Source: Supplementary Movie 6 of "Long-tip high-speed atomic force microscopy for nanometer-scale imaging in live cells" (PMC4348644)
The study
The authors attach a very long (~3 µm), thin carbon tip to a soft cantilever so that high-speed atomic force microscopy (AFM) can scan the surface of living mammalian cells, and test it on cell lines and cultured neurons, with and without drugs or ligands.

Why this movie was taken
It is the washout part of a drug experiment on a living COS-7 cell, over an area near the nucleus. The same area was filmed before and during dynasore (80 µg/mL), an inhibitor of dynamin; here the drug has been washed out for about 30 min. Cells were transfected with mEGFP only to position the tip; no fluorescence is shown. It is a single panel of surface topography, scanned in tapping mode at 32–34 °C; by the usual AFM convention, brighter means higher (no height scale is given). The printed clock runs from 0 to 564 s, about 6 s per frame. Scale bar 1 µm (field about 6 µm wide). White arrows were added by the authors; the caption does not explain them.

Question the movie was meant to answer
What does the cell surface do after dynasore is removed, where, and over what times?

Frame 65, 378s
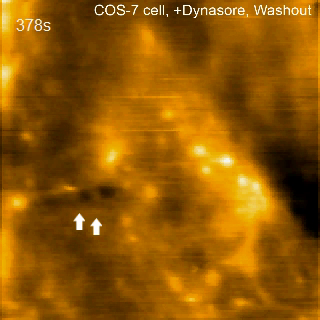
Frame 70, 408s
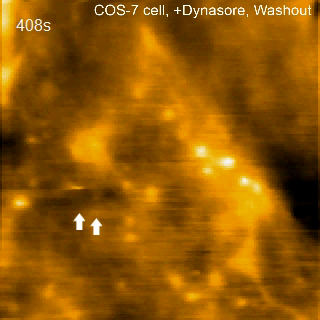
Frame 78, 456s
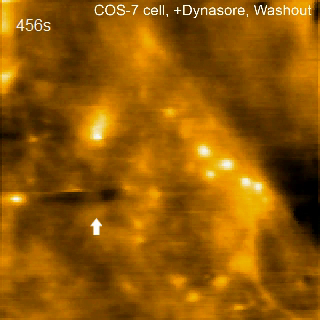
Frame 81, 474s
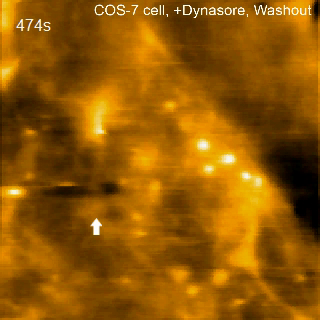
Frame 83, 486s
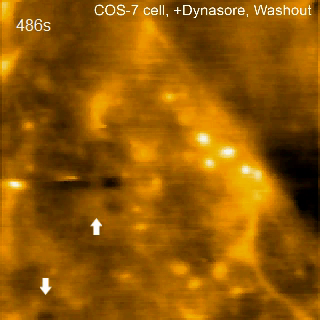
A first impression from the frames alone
The second bulge is part of a horseshoe-shaped rim around a hollow about 1 µm wide, like a dorsal ruffle or macropinocytic cup. Seen: as the plateau moves away from the ridge (396-414 s), a raised band links it up and around to the ridge, with a hollow about 1 µm wide inside. The bulge then sharpens into a crest on the far side of that hollow (426-468 s). The hollow partly fills and the crest sinks by 486 s. Known: actin-driven dorsal ruffles and macropinocytic cups form curved walls around a depression over minutes, and can work without dynamin. Inference: this may be an incomplete cup, not an isolated swelling, so the surface may use a second, larger uptake route besides small pits. The notes treated bulge and hollow separately. An unrelated bulge beside a sagging cortex is the main alternative.

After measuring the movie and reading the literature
Moving surface bulge beside a shallow, open hollow
In one cell filmed after a drug was washed off, one micrometre-wide bulge slid across the surface while the ground beside it sank and refilled, but the arch around the hollow was mostly older relief and stayed open, so it looks more like a passing swelling than a large drinking cup; its cause was not tested.

One event in one cell is all there is. No actin, PIP3 or uptake marker was recorded and true height is unknown, so the tests that would show a cup cannot be run.

What is seen: between 372 and 490 s a bulge forms on low ground beside the ridge, slides away from it, then along it, sharpens into a crest and fades. Meanwhile the floor between bulge and ridge sinks and refills. The movie is levelled line by line, which darkens rows holding a tall bulge, but simulated linear levelling gives only -19 of the -67 observed and the wrong sign in the left trough; re-aligning rows on four outside windows leaves -70 to -85. A fall of similar size does occur elsewhere in the movie.

The shape claim is half right. A continuous raised path joins bulge to ridge over the top, but the southern side is open and spills far lower. The upper band and ridge were there before. The new parts are the bulge and a short link, which outlasts the hollow. The hollow is about 1.5 µm wide. The same ground was as low in the first two minutes with no bulge, and sank again after the bulge had gone. Of two bulges that could be followed, only this one has an arch and hollow.

A cup's wall should contract, close or collapse inward. Here the crest moves outward and the floor simply rises. Relief is probably tens of nanometres (150 nm bar for earlier frames; inference), against about 2 µm for a macrophage ruffle. Flattening by the tip keeps a failed cup possible, at about 0.12.

A passing swelling over existing relief fits better, at about 0.55. That actin drives it is inferred: labelled swellings in COS-7 sometimes become large ruffle-like protrusions, and dynasore is reported to suppress ruffling. Against this, those swellings sit at pits and none was found here. Caps in this paper can last as long as this bulge, so an oversized cap, like an organelle below, stays open.

No such event appears in four other movies, two of them judged only by eye on sampled frames. In the same cell under dynasore a steady arch stands beside a slowly drifting hollow for ten minutes, so an arch with a hollow is not itself a sign of uptake. The paper reports only pits here and its stills stop at 210 s. A second, larger uptake route is not supported.

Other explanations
1. Incomplete macropinocytic cup or circular dorsal ruffle, about 0.12. For: an arch surrounds a sinking floor for about a minute, the bulge becomes a crest, and a ruffling inhibitor has just been removed. Against: open side; crest moves outward and along, not inward; floor rises in place; most rim pre-exists; relief probably tens of nm against ~2 µm for a macrophage circular ruffle, and CDR fronts 5-10 µm wide. The tip may flatten a soft ruffle. Deciding test (actin or PIP3 marker, dextran, EIPA): not possible here.

2. Oversized pit-closing 'cap', about 0.13. For: caps in this paper reach similar durations (Supp. Fig. 4a, top trace, roughly 100 s) and the Fig. 4c cap with its marked circle is several hundred nm wide. Against: no pit at the birthplace before frame 64 (dips -10 to -28 against -43 to -62 at a visible pit), and it travels. The authors arrow a pit near that place only until about 138 s, some 230 s earlier.

3. Organelle pushing up from below, about 0.15. For: rounded start. Against: blob to wedge to crest. Untested.

4. Levelling or scanning artefact making the whole hollow, about 0.05: checks go against it.

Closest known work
Nearest: PMC5953504 (opened at passages). Same: COS-7, HS-AFM, surface swellings, 'large swellings', some growing into large ruffle-like protrusions with actin. Differs: tied to clathrin pits, capping swellings 378 nm wide, 38 nm high, closing in 23 s; no sinking hollow in the passages read; no dynasore washout. Left as new: only the pairing of one travelling bulge with sinking ground beside it, seen once.

PMC10393992 (opened at passages): one-sided bulges closing pits in COS-7. Differs: pit-bound.

PMC5481797 (opened at passages): circular dorsal ruffles; much larger rings that contract and collapse.

PMC8355319 (opened at passages): macropinosome formation in macrophages, ~2 µm ruffle; retracting failed cups seen after PI3K inhibition.

PMC4396812 (opened at passages): dynasore inhibits ruffling independently of dynamin; no surface imaging in passages read.

PMC8316521 (opened at passages): SICM/SOFI of COS-7; no cups in passages read.

PMC6593877, PMC3080874, PMC8560551: search results only, not opened.

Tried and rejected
Levelling as sole cause: simulated at orders 0-5 and re-aligned on four windows. Drift: bead registration. Closed ring: southern spill level. Steady bulge-hollow coupling: fails outside this event. Pit cap: no pit found.

Arch and hollow as a general pairing: the first bulge (about 100 s after start of movie to 186 s) has nearby falls of -45 and -55, but 70-75 px away at the limit of the search and with no arch, so I do not count it. That search picks the lowest neighbour and is biased towards finding falls.

My earlier wording that the dynasore arch shows 'little change' was too strong: the arch is steady (SD 5.9) but its hollow drifts between 123 and 81 over the panel.

Overall livelier surface after washout (54 s SD 17.1 against 11.7, 9.0, 7.3): not used, because drift, painted arrows and display scale could cause it. Two-cycle slow rise and fall of the low ground: too few cycles.

